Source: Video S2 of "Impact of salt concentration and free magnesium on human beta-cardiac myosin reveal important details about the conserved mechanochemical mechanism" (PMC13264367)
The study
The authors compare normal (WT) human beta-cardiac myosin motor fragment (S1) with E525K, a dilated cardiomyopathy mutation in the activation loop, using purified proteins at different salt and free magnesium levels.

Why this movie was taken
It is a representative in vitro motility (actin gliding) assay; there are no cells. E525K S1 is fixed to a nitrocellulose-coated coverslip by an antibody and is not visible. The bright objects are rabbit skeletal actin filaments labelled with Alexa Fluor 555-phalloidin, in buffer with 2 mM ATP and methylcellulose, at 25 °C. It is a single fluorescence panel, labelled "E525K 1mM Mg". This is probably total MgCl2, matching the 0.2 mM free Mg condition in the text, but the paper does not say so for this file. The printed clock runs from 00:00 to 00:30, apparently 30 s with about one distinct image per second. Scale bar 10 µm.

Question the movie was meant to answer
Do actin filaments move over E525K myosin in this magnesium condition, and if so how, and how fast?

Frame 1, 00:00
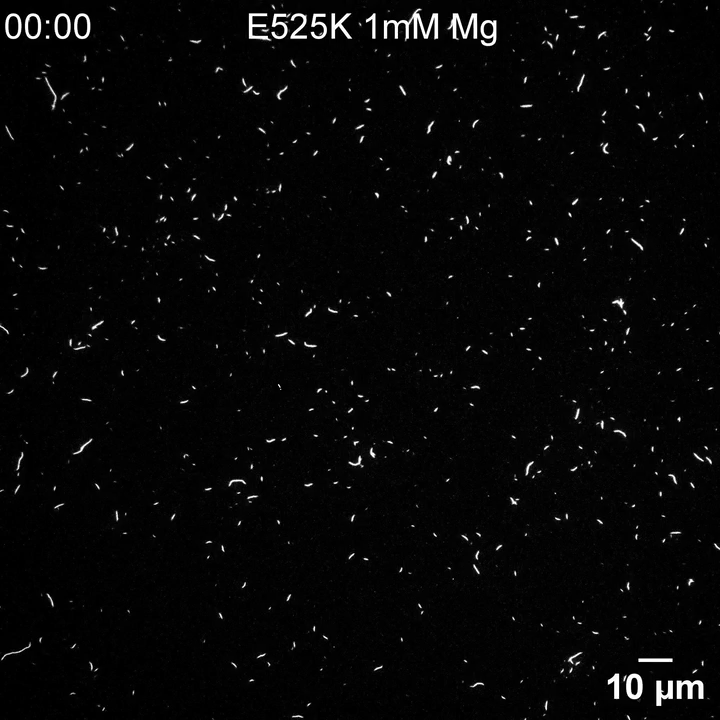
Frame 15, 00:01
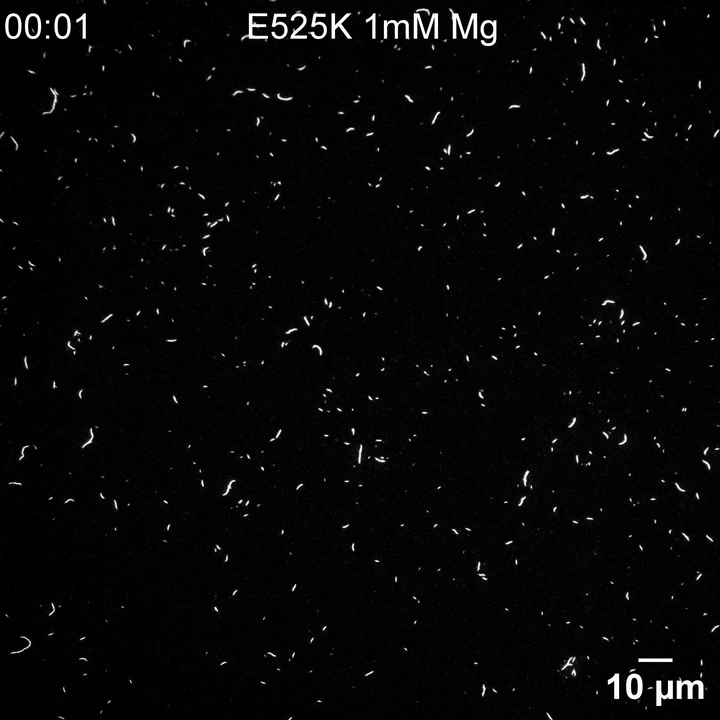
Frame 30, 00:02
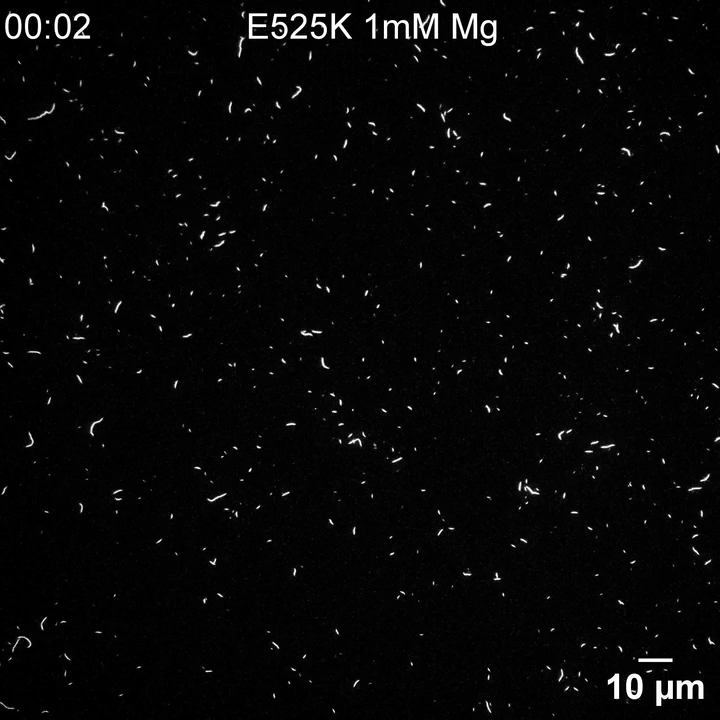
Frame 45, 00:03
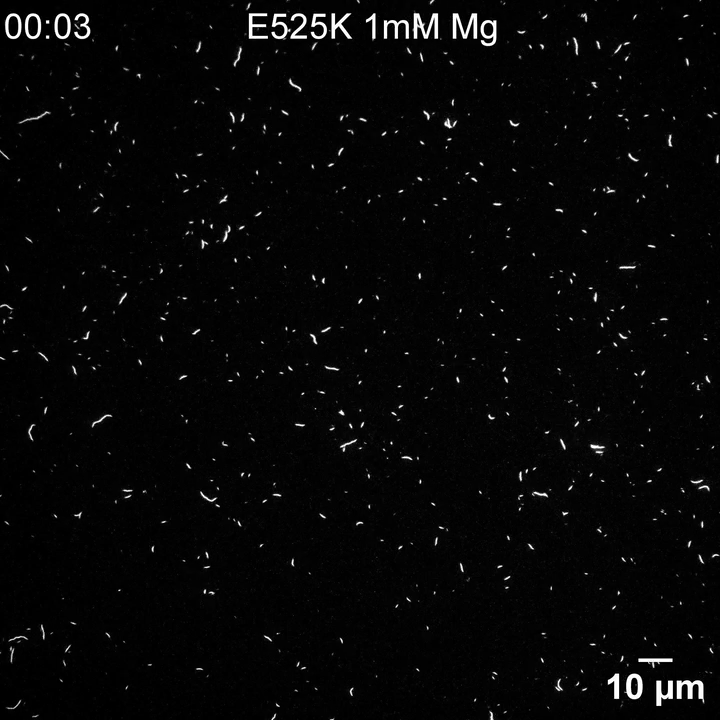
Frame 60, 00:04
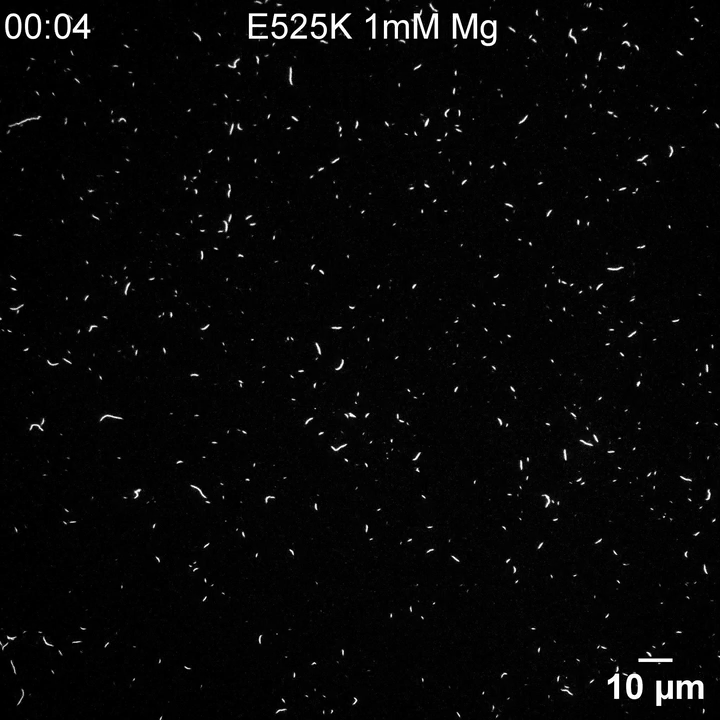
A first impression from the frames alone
E525K appears to lose less speed than WT when magnesium rises. My summary estimates on the same kind of clock are about 3.8 (E525K) and 3.2 (WT) µm per clock second at 1 mM, and about 1.0 and 0.4 at 10 mM. The mutant's advantage is then about 1.2-fold at 1 mM but about 2.5-fold at 10 mM. A common clock error would not change these ratios. Slower ADP release alone need not produce this mutation-magnesium interaction. A possible explanation is that added MgCl2 also screens charge and the E525K loop keeps productive actin contacts under screening; altered magnesium sensitivity of ADP release is another. Only the 1 mM E525K value comes from these frames, and each condition is one representative movie.

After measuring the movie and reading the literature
Mutant heart myosin's lead under magnesium, already plotted
In one movie per condition, a mutant human heart motor protein moves actin about 1.3 times faster than the normal one at low magnesium and about 2.4 times faster at high magnesium; the paper already plots this, and because the mutant simply stays about 0.6 micrometres per second faster at every dose, 'loses less speed' is true only as a fraction.

The first reader's speeds are right, but the result is already in the paper and its headline depends on the scale chosen.

There is one movie per condition, so one WT-E525K pair at each magnesium level. Median gliding per clock second was 3.03 and 3.86 µm (WT, E525K) at 1 mM MgCl2, and 0.42 and 0.99 at 10 mM. The mutant's ratio grows from about 1.3 to 2.4. Synthetic movies with known speeds were recovered within 1%, and a histogram that links nothing agrees. Pausing and drift do not explain it. Displacements cycle short-long-short every three images in four of four movies, so the images are probably not evenly spaced in time; the pattern is shared, so ratios survive.

The source paper plots and tests this in Fig 6 and Table S6 from three preparations. The ratio is above its 0.2 mM value at four of five higher doses. At the top dose the authors get p = 0.057 and write that sensitivity is similar; my log-scale test gives 0.017, or 0.086 after correction.

The strongest evidence against 'loses less speed' is that the table fits a constant difference: E525K is about 0.64 µm/s faster at six of six doses (p = 0.96), whereas a constant ratio fits badly (p = 0.004, approximate). A fixed lead over a falling speed gives a growing ratio. In the movies the mutant even loses slightly more absolute speed.

Neither mechanism the reader offered is favoured. Ionic strength was balanced with KCl and salt shifts gliding equally in both proteins, against bulk screening. ADP release slows more in E525K (3.0-fold) than in WT (1.8-fold), the wrong direction.

The cause is untested. One inference is that attachment or phosphate release limits WT at high magnesium, since its ATPase falls to about zero there. The movies do not favour the simplest form: WT speed does not rise with filament brightness at 10 mM, yet does at 1 mM. The salt series is also against it: WT ATPase falls 11-fold while gliding gets faster. Preparation differences or drag remain possible.

Verdict: observation confirmed; interpretation partly supported, because the ratio change is seen but its cause is not shown. The remaining interest is a contrast between ADP release and gliding within the authors' own tables. Speed against myosin density at low and high free magnesium would be the useful test.

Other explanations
(1) Fixed lead plus common slowing, ratio change being a matter of scale: best fit to 6 of 6 doses; no mechanism is known to me that adds a fixed speed. Likelihood 0.4 as the sufficient description. (2) Bulk charge screening by MgCl2: the Methods say ionic strength was balanced with KCl, and gliding rises with KCl equally in both proteins. Likelihood 0.05; specific Mg binding is not excluded. (3) Altered Mg sensitivity of ADP release: wrong direction (Table S7). Likelihood 0.05 as the cause. (4) Preparation, active-head density, dead heads or drag: N=3 in the table, but low-Mg SDs are large (WT 2965±854), and movies have one surface each. The brightest WT 10 mM filaments are slowest (0.34, n = 26), which fits some drag. Likelihood 0.2. (5) Timing, scale or tracking error: same clock cycle and scale in 4 of 4 movies, synthetic speeds recovered within 1%. Likelihood 0.03. (6) Pausing: mean paused fraction 6% in WT and 1% in E525K at 10 mM; moving-only ratios unchanged. Likelihood 0.03. Rivals overlap and do not sum to one.

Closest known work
Nearest opened: PMC13264367 (the source). Same data, same comparison, already plotted and tested; it concludes 'similar' sensitivity. What is left as new is only a re-reading of its tables: constant difference rather than constant ratio, and opposite direction to ADP release. Others, opened by passages only: PMC9691020, E525K without an Mg series in the passages; HMM gliding equal to WT (852 and 853 nm/s), S1 gliding for E525K not determined. PMC3662761, Dictyostelium myosin-5b gliding slows 2.5-fold with free Mg, explained by ADP release; no mutant. PMC8560993, gliding depends on attachment and detachment kinetics; no Mg series seen. PMC12772213, cardiac M493I, slow ADP release and slow gliding; no Mg series seen. The authors' refs 4 and 9 were not found by search and not read.

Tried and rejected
Rejected as causes: frame timing, drift and regional patchiness (18), mislinking (9, 10, and synthetic control 34), pausing (12, 31), centroid noise (chord 0.40 against path 0.42). Tests that went against my first reading: WT 10 mM speed flat with brightness (rho 0.00; moving only -0.09; brightest group slowest); WT 1 mM rises with brightness (rho +0.32, quartile medians 2.68, 3.00, 3.11, 3.20); E525K 1 mM falls slightly (rho -0.20, 3.93 to 3.80); E525K 10 mM rises slightly (rho +0.17); constant-difference fit p = 0.96 (34). Tests that cannot be run here: replicate movies, intermediate Mg movies, speed against myosin density, per-preparation raw speeds, attachment rate against Mg.

